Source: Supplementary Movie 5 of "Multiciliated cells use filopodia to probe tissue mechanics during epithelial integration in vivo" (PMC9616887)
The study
The authors film living Xenopus laevis embryos, from early neurula stage, as multiciliated cell (MCC) precursors move from the basal layer into the superficial epithelium of goblet cells. In integration, an MCC inserts between goblet cells and expands an apical domain at the surface. The authors study how MCCs interact with the vertices where goblet cells meet.

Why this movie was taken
It is a loss-of-function test of LSR (angulin-1), a structural protein of epithelial vertices. A morpholino (LSR MO#1) was injected mosaically, so control and depleted MCCs can be compared in one tissue. Green is LifeAct-GFP, an F-actin marker, in both control and depleted MCCs. Magenta is H2B-RFP, a nuclear marker co-injected with the morpholino, so it marks LSR-depleted cells; control MCCs lack it. Single panel, confocal; the printed clock runs from 0 to 128 min, about 2 min per frame. Scale bar 20 µm.

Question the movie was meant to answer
How do LSR-depleted MCCs behave over time compared with control MCCs in the same epithelium?

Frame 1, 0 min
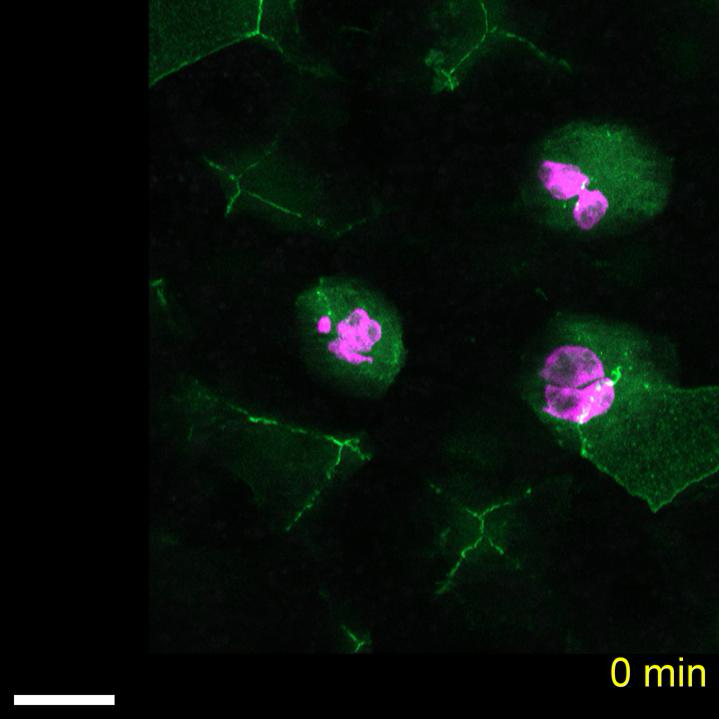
The system is the two-layered embryonic epidermis of *Xenopus*. Mostly unlabelled goblet cells cover the surface, and MCC precursors rise from beneath them, wedge between them and then expand an apical domain that will carry cilia. In other work, intercalating cells enter where three or more goblet cells meet, and angulin-1/LSR organises tricellular junctions by recruiting tricellulin. The experiment asks whether an MCC needs its own LSR to engage those vertices.

At the start, the control MCCs, which lack H2B-RFP, appear to be already reaching into the goblet-cell layer. Their LifeAct-labelled F-actin forms slender arms that branch at three- or four-way points, probably following goblet-cell junctions outward from vertices. The cell bodies below are faint, probably because they lie deeper.

The three H2B-RFP-positive, LSR-depleted MCCs look different. They are rounded, with diffuse LifeAct signal and only short F-actin threads, without a comparably extended branched array. Their nuclear signal is lobed or divided, which could reflect deformation, damage, recent division or overlapping cells. The broad, sharply bordered LifeAct-positive polygons are probably superficial cells, or MCCs already expanded apically. No depleted cell shows a clear apical domain, but one frame cannot separate delay from failure.

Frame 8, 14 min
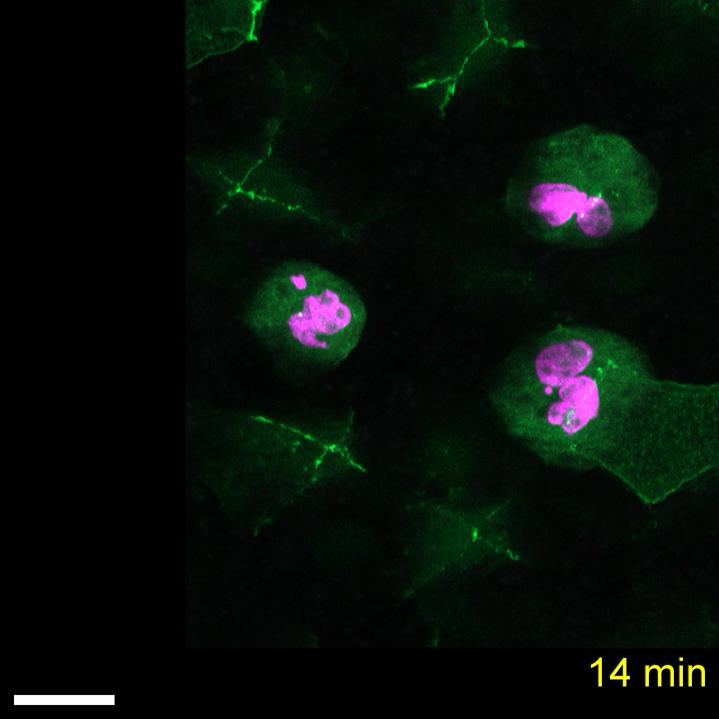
The control MCCs hold their places while rebuilding their protrusions, which fits probing of goblet-cell junctions from anchored vertices. The lowest also seems to draw its contact together: at 0 min its F-actin links two three-way branch points about 4 µm apart, and by 14 min they have merged into one compact hub. In other work, MCCs remodel overlying junctions into high-order vertices before anchoring (PMC12274442). The vertices are unlabelled here, so this is probable rather than seen. Other branch points stay nearly fixed, but arms lengthen, shorten or fade within minutes, and one broad, ruffled tip resolves into a crisp fork. Between the depleted cells, a faint branched array grows, then is almost gone by 14 min, probably a failed probe by a deeper control MCC.

The LSR-depleted MCCs remain rounded, and their short actin threads build no lasting array. The leftmost slides steadily about 9 µm relative to the control hubs, so it may lack firm attachment to a vertex, although tissue movement could contribute. Depleted nuclei shift and reshape but stay lobed, which makes recent division less convincing than deformation or damage. No new apical domain opens in either group.

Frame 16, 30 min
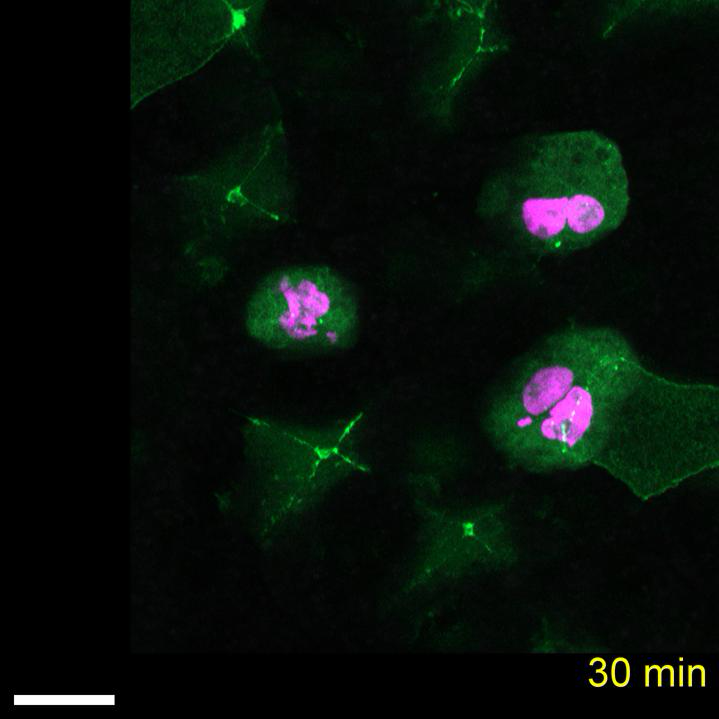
The control MCCs probably begin moving from probing to apical insertion. At the fixed hubs of three of them, LifeAct-labelled F-actin condenses, each at a different stage by 30 min. The upper-left hub shows a partial loop about 3 µm across from 28 min, the lowest has become a small square of 2–3 µm with two tiny dark pores, and the middle one is still a solid bright wedge. These may be nascent apical domains, though they need to close and widen to confirm it. Arms still turn over; the lowest cell makes a full star, then shortens it as its hub compacts. F-actin also brightens at the corner of the broad upper-left polygon, which would fit an MCC docking at a superficial-cell vertex.

The LSR-depleted MCCs build no comparable hub, only transient specks and short threads. They are not inert: the upper one pulls in one margin and becomes angular, while the leftmost becomes more compact as its nuclear fragments rearrange. That cell's earlier slide has largely stopped relative to the controls, weakening my suggestion of poor anchorage.

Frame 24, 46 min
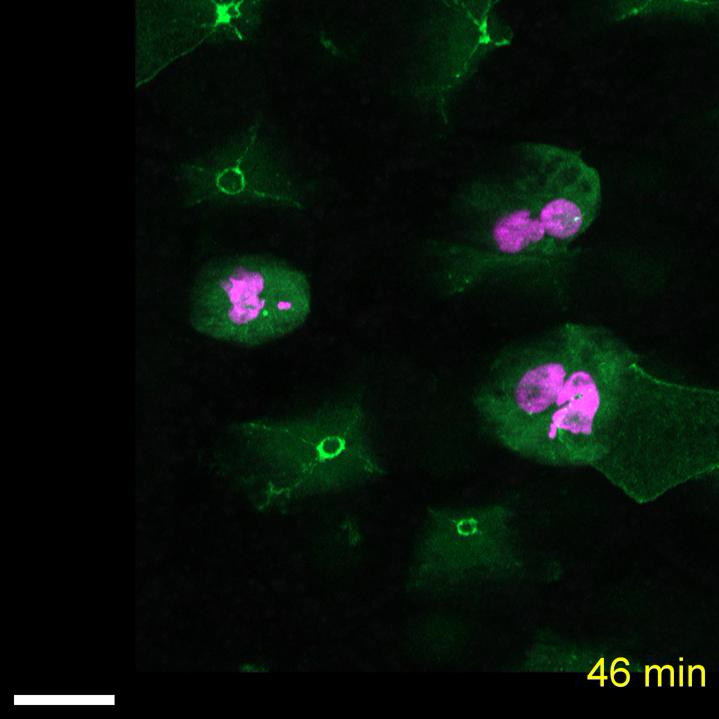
Three control MCCs have now opened apical domains at the hubs they held while probing. This confirms that the tiny loops at 30 min were nascent insertions. The middle cell's ring widens gradually from about 38 min. The upper-left cell's hub stays compact until about 40 min, then opens quickly into a ring by 44 min. By 46 min the domains are about 4–5 µm across, each edged by LifeAct-labelled F-actin, probably along new junctions with goblet cells. In other work, MCC apical expansion is driven largely by actin-based pushing. The middle cell extends one long arm around 36 min, then its arms fade as the ring grows, which suggests a switch from probing to expansion. The two uppermost hubs remain bright but unopened.

The LSR-depleted MCCs form no ring or lasting hub. The leftmost slides again, about 10 µm past nearly stationary control hubs, so my doubt about poor anchorage now looks premature. The upper one also shifts and becomes angular, with darker, vacuole-like areas, while the lower right one largely stays put.

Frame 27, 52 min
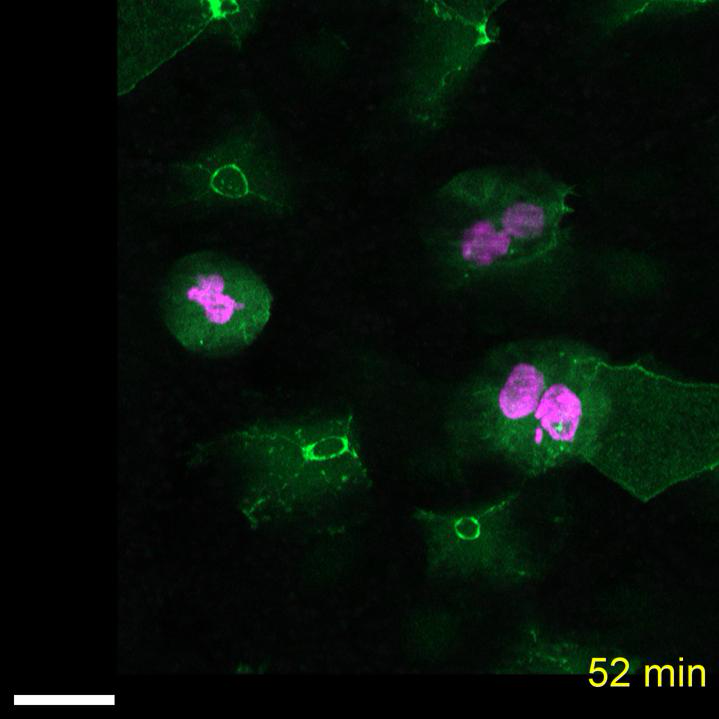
The three inserted control MCCs keep expanding their apical domains without leaving their entry sites. The upper-left ring widens from about 5.5 to 7 µm, becomes angular and gains a few faint internal F-actin dots. The middle one stretches to nearly 9 µm along one axis, with F-actin concentrated at its ends, probably where the ring meets goblet-cell junctions that pull on or guide it. The lowest grows more slowly and regains arms by 52 min, so expansion does not simply replace probing as I suggested; the two overlap.

The LSR-depleted MCCs still open no domain. Relative to the stable rings, all three shift the same way: the left and upper cells by about 6–7 µm, the lower right by about 4 µm. A dim, out-of-focus cell without H2B-RFP, below the lowest control MCC and probably deep, does not share that shift, staying within about 3 µm of its place. The whole deep layer is therefore probably not sliding, and either migration or weak coupling peculiar to the depleted cells fits better. The upper cell's H2B-RFP and LifeAct signals dim sharply from about 48 min, probably because it dips below the focal plane. Short F-actin spikes on its trailing margin, clearest at 50–52 min, may be retraction fibres stretched from weak contacts.

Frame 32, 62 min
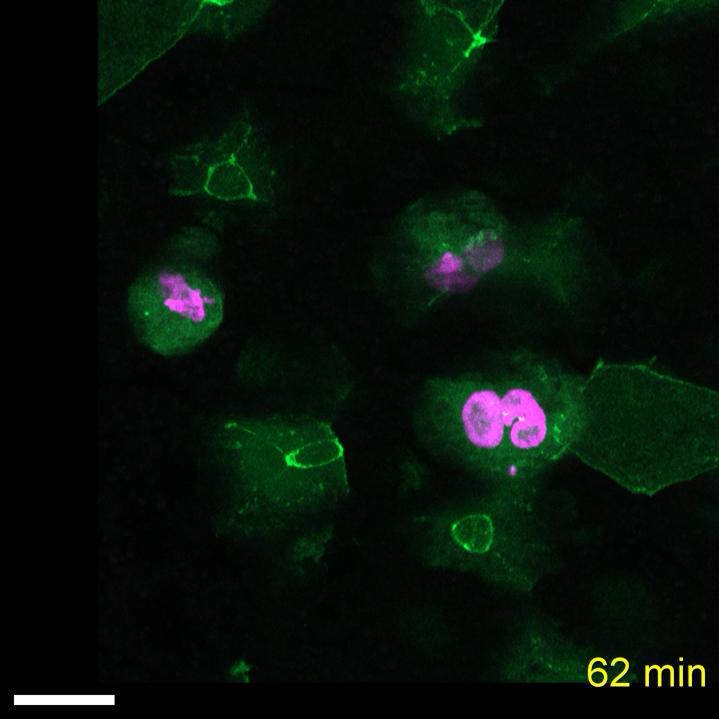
The three inserted control MCCs continue to enlarge their apical domains, and goblet-cell junctions now seem to shape them. The lowest, previously slowest, catches up, widening from about 5 to 8 µm. The upper-left domain reaches nearly 10 µm and turns triangular by 62 min, with LifeAct-labelled F-actin arms running from its corners. The middle one lengthens to about 11 µm, ending at a straight junction-like edge. Outward actin-based pushing, resisted or guided by junctions at the corners, would fit these shapes. The top-centre hub remains unopened while its arms keep remodelling.

The LSR-depleted MCCs still form no domain. All three, now including the lower right cell, move about 6–9 µm the same way past the rings, while the dim deep-lying cell below the lowest control MCC shifts less and in another direction. This keeps weak anchorage or migration of the depleted cells themselves ahead of bulk sliding. The upper cell's F-actin spikes vanish by 54 min, consistent with short-lived contacts, and a faint cell without H2B-RFP becomes clearer beside it and puts out F-actin threads. The lower right nucleus folds into a curled shape, suggesting continuing deformation.

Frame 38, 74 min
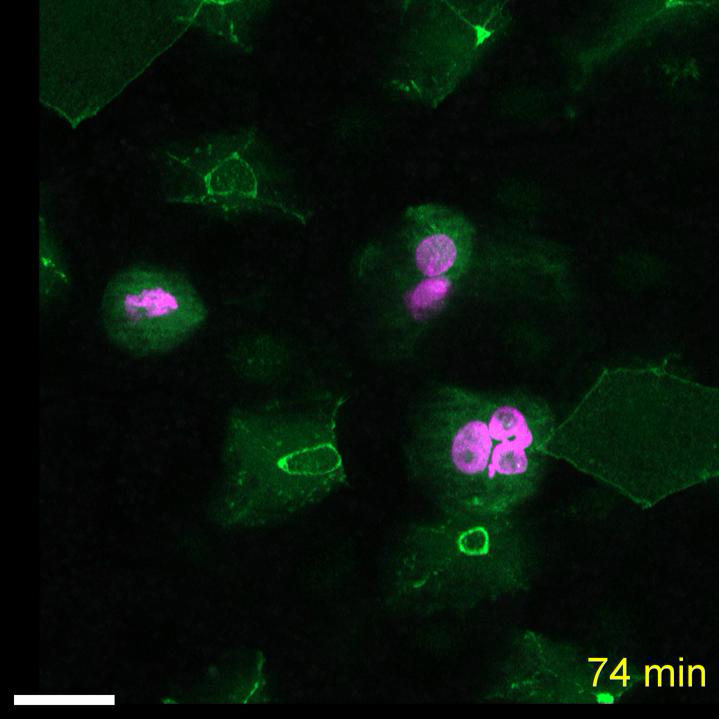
Apical expansion in the control MCCs turns out to be reversible, and in the lowest MCC the reversal comes with a burst of internal F-actin. At 64–66 min bright LifeAct puncta fill that domain, raising its internal signal by more than half, while its area drops from about 40 to 22 µm² in two minutes. It falls to about 16 µm² by 70 min as the puncta fade and the rim thickens and brightens, then recovers to about 20 µm² by 74 min. A contractile pulse of the cell's own apical actomyosin would fit better than passive squeezing by goblet cells; in other work, calcium bursts trigger such contraction and re-expansion in *Xenopus* MCCs (PMC11942550). Neither calcium nor myosin is labelled here. The upper-left domain stays near 10 µm, keeps its corners and sends a long arm from a lower corner. The middle domain lengthens only slightly. The top-centre hub compacts into a bright triangle without clearly opening.

The LSR-depleted MCCs still build no ring. They move a further 6 µm or so past the rings, but the lower right one goes obliquely to the others, so uniform sliding is not the whole story. Its nucleus becomes multilobed beside a small H2B-RFP fragment, while the upper cell's resolves into two smooth bodies. Abnormal division or overlapping cells therefore deserve more weight than I gave them.

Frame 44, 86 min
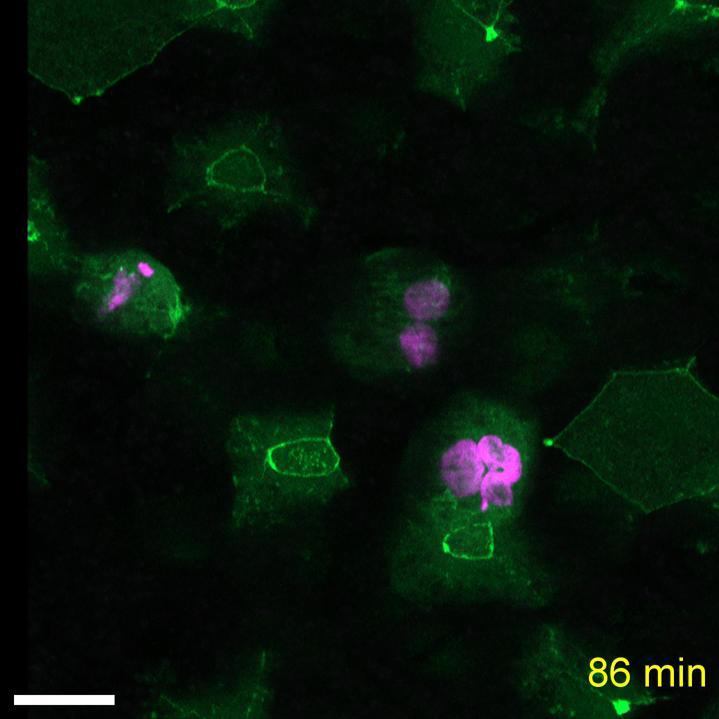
The control MCCs resume apical expansion, and the lowest one shows that its earlier shrinkage was only a pause. Its domain widens from about 6 to 10 µm, nearly tripling in area, while the thick LifeAct-labelled rim thins, as if a contracted ring has relaxed and pushing regained the advantage. The middle domain broadens to roughly 14 by 7 µm, and the F-actin puncta inside it, present from the start of this interval, brighten to their clearest by 86 min, probably an apical actin network building inside the ring. The upper-left domain gains about a quarter in area, and the top-centre hub stays closed. A further control MCC at the left edge holds a bright, armed hub, which from about 82 min surrounds a dark pore about 1 µm wide, probably a nascent domain.

The LSR-depleted MCCs still open no domain. The leftmost moves about 5 µm toward that edge while the other two travel about 5–9 µm mostly at right angles to it, so my sheet-sliding account now looks inadequate; independent movement probably contributes. The lower right cell increasingly overlaps the lowest control MCC, presumably beneath it. The leftmost builds an F-actin patch at its trailing margin by 86 min as a chromatin fragment separates, consistent with faulty mitosis or nuclear breakup.

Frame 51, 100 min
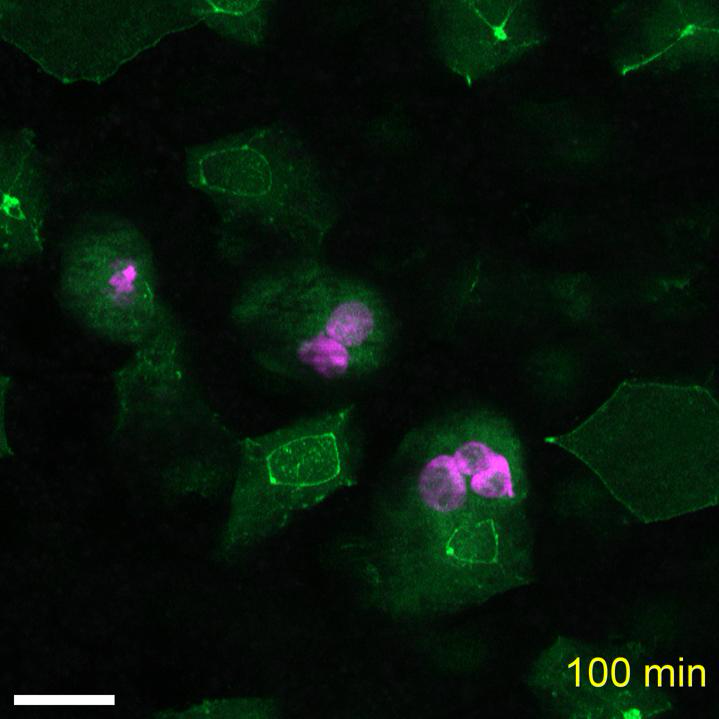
The three inserted control MCCs keep enlarging their apical domains, now filling out into broader, cornered shapes, as pushing meets goblet-cell junctions. The middle domain stays about 14 µm long but widens from roughly 8 to 10 µm, becoming four-sided. Its interior LifeAct puncta persist, supporting my suggestion of an apical actin network. The upper-left domain reaches about 14 by 10 µm, while the lowest grows little and shows faint internal puncta. The top-centre hub stays closed with strong arms. The left-edge control MCC keeps its pore through the whole interval and slowly widens it to nearly 2 µm beside a dense F-actin hub, so it is opening slowly rather than flickering.

The LSR-depleted MCCs still form no domain. The upper one travels about 16 µm past stationary rings, its lower nucleus becoming lobed, then pointed, probably squeezed during movement. A dim, probably deep, H2B-RFP-negative cell nearby shifts only a few micrometres, so the displacement belongs to the depleted cell rather than to a moving deep layer. The leftmost loses its F-actin patch by about 96 min, so that contact was transient. Its chromatin fragment rejoins or overlaps the main mass, so lasting fragmentation at 86 min was an overreading.

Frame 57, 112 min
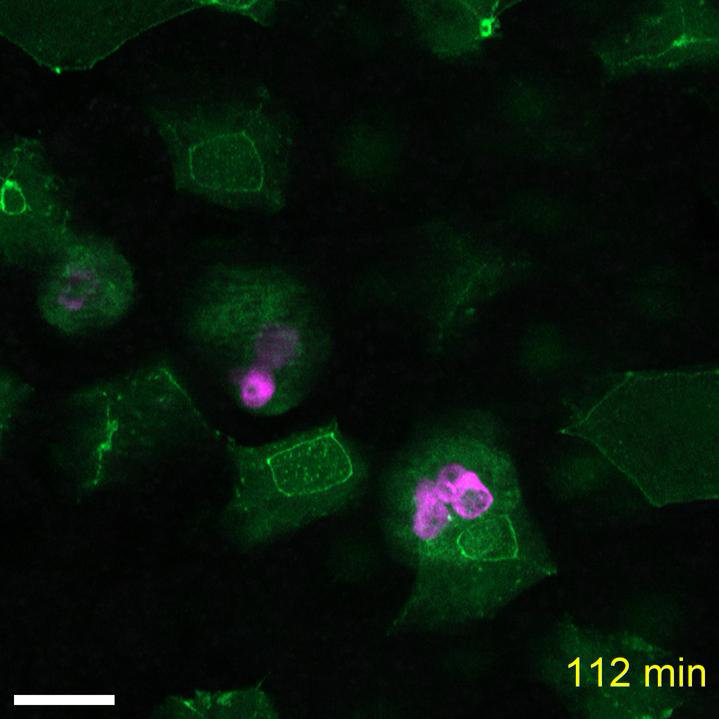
The control MCCs are still being recruited to the surface while earlier arrivals widen their apical domains. The left-edge cell's slowly opening pore expands quickly after about 104 min into a clear LifeAct-edged ring about 5 by 7 µm, confirming a fourth insertion. The top-centre hub, closed for over an hour and a half, shows a dark pore from about 102 min. One or two such pores persist through 112 min, when a tiny loop about 2 µm wide inside is clear, so it is probably starting to open too. The middle domain grows to about 17 by 11 µm and keeps its internal puncta; the lowest reaches roughly 12 by 9 µm despite the depleted cell overlapping it. To the left of the middle MCC, a faint control cell extends bright F-actin strands from about 106 min, probably starting to probe junctions, so insertion is asynchronous.

The LSR-depleted MCCs remain rounded and ringless. The upper one travels about another 13 µm relative to the neighbouring ring. Its lower nuclear body buds a small vesicle at 108–110 min, then looks compact and bright, suggesting blebbing or condensation. The leftmost cell's H2B-RFP dims, perhaps because its nucleus sinks out of focus. Continued motility without engagement argues against simple inactivity, though these abnormal nuclei leave general ill health possible.

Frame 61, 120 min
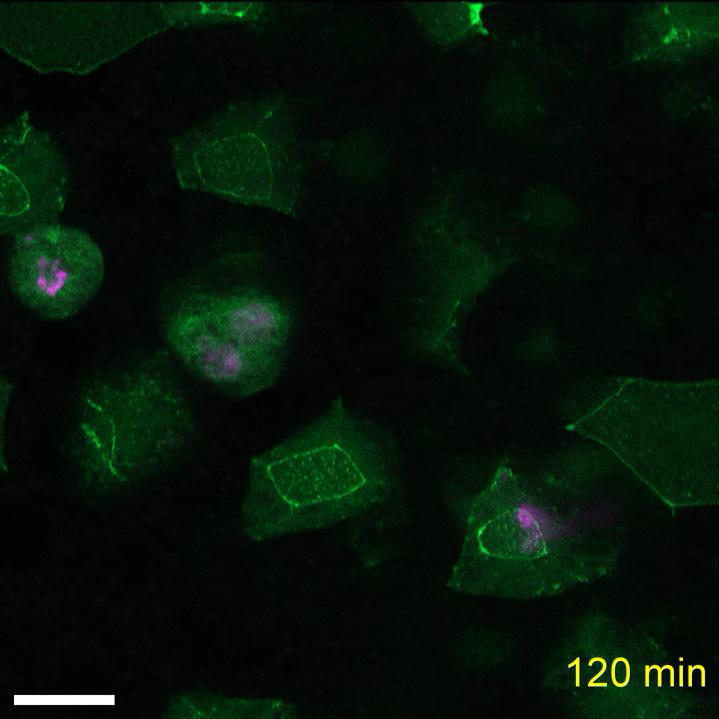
Control MCCs keep enlarging the apical domains they have secured. The left-edge MCC is fastest, its LifeAct-edged ring growing from about 7 to 10 µm in the visible dimension. The middle domain lengthens slightly to about 18–19 µm and retains its internal puncta. The top-centre hub still shows a pore at 114 min, but by 116–120 min it is an elongated F-actin knot without a clear hole, so a lasting opening is not confirmed. The faint control cell left of the middle MCC spreads several F-actin strands but has no hub, still apparently probing. A second faint control cell, in the area the upper depleted cell has vacated, extends a bright strand at 116 min, a similar early probe.

The lower right LSR-depleted MCC loses its rounded body. At 114 min a dense, fibrous LifeAct sheet covers part of the neighbouring control ring, and by 116 min the round LifeAct-filled body is gone. Its nucleus then smears, curls and shrinks until, by 120 min, mainly a small H2B-RFP patch overlaps that ring. This is too abrupt for steady migration; breakup fits, though fast sinking or squeezing beneath the control cell could contribute. The leftmost nucleus brightens into a clumpy ring, suggesting mitosis or degeneration, while the upper cell's compact nuclear body becomes diffuse, making lasting condensation at 112 min unlikely. No depleted cell opens a domain.

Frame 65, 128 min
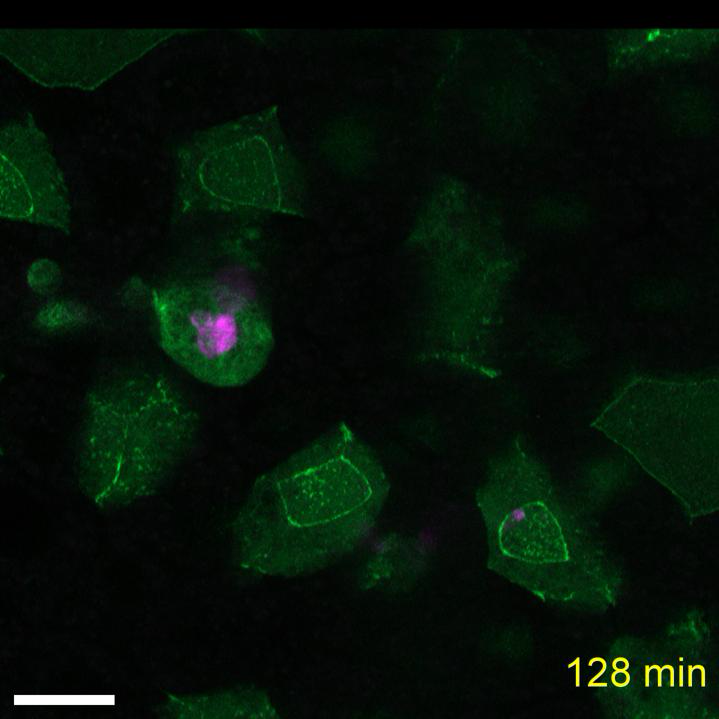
The four inserted control MCCs end the movie with stable, LifeAct-edged apical domains. The lowest ring grows from about 9 to 12 µm in its shorter dimension, with denser internal puncta fitting a maturing apical actin network. Two more control cells keep probing. Left of the middle MCC, one cell's strands break into scattered F-actin by 126 min, then reform a branched array at 128 min. On the other side of the upper depleted cell, a second spreads a connected, branching F-actin array at 122 min that breaks up by 126 min, leaving a broad cell edged with short strands. Neither has a hub, so both seem to be still searching for junctions.

The LSR-depleted MCCs finish without a domain. The leftmost cell's ringlike chromatin becomes two patches by 124 min, and two small bodies replace the round cell by 126 min. Division followed by sinking is possible, but their small size, still shrinking by 128 min, and lack of visible H2B-RFP make fragmentation at least as likely. Around the lowest control MCC, scattered H2B-RFP pieces shift within minutes without any rounded cell body, which favours breakup of the lower right cell. The upper cell's nucleus brightens beside a new F-actin spike. Depletion therefore accompanies failed integration, but ill health remains a confounder.

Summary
Control MCCs in this epidermis climb from beneath the goblet cells, probe junctions with branched F-actin arms, anchor at hubs (probably goblet-cell vertices) and open apical domains there. At 0 min several controls already hold hubs, and one merges two branch points about 4 µm apart into a single hub by 14 min. Three condense their hubs into bright knots or tiny loops around 30 min and have clear LifeAct-edged rings, 4–5 µm across, by 46 min. A fourth holds a pore from about 82 min and widens it into a clear ring by 112 min. A top-centre hub stays closed for about 100 min, shows a tiny pore at 102–114 min, then loses it near the edge of view, so insertion is asynchronous. Rings grow unevenly and become cornered; one loses over half its area at 64–70 min, as internal F-actin flares, before recovering. This fits actin-based pushing against junctional and contractile tension, though no force was measured. Internal F-actin puncta appear soon after opening: faintly from about 52 min in one ring, from 64 and 70 min in the others.

The three LSR-depleted MCCs stay rounded, make only transient actin threads and move past the control rings. Two appear to break up or leave the focal plane between 114 and 128 min; one remains rounded.

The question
Control MCCs anchor, keep their positions and expand apical domains; LSR-depleted MCCs form no lasting branched hub, wander and never open a domain. The movie shows this contrast clearly: compare 0 min (branched versus rounded cells), 46 min (three control rings, none in depleted cells), 100 min and 128 min. It only partly answers why. The result fits an MCC needing its own LSR to engage vertices, but vertices, LSR and tricellulin are not labelled. Only three depleted cells are followed, their nuclei are abnormal from the start, and at least one probably fragments. Delay, ill health or morpholino toxicity therefore remain possible, especially since some controls are also still probing at the end.

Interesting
1. The upper depleted MCC travels roughly 75 µm net past the nearly fixed upper-left control ring. Dim H2B-RFP-negative cells that probably lie deep drift only a few micrometres over stretches of 20–40 min, so bulk deep-layer flow is unlikely, although those cells may be anchored by their own LSR. LSR may be needed for capture at vertices rather than for motility. The displacement is clear; its cause is uncertain. Tracking depleted cells, deep neighbours and labelled goblet vertices together, with LSR rescue, would test this.

2. Depleted nuclei are lobed or paired, and their chromatin later rearranges or fragments. Failed cytokinesis, or death of cells that cannot integrate, could explain this. The abnormality is clear, its link to LSR weak. A second morpholino, rescue, control-morpholino cells with H2B-RFP, and membrane and caspase reporters would test it.

3. The lowest control domain fills with F-actin puncta at 64–66 min as its area halves within two minutes; the rim then thickens to 70 min, and the domain re-expands as the rim thins (by 86 min). The internal flare favours a contractile pulse of the cell's own apex over squeezing by goblet cells. In other work, calcium bursts contract the MCC surface, which then re-expands (PMC11942550). I am moderately confident, from one cell; imaging calcium and myosin, and laser ablation of the ring or neighbouring junctions, would test it.

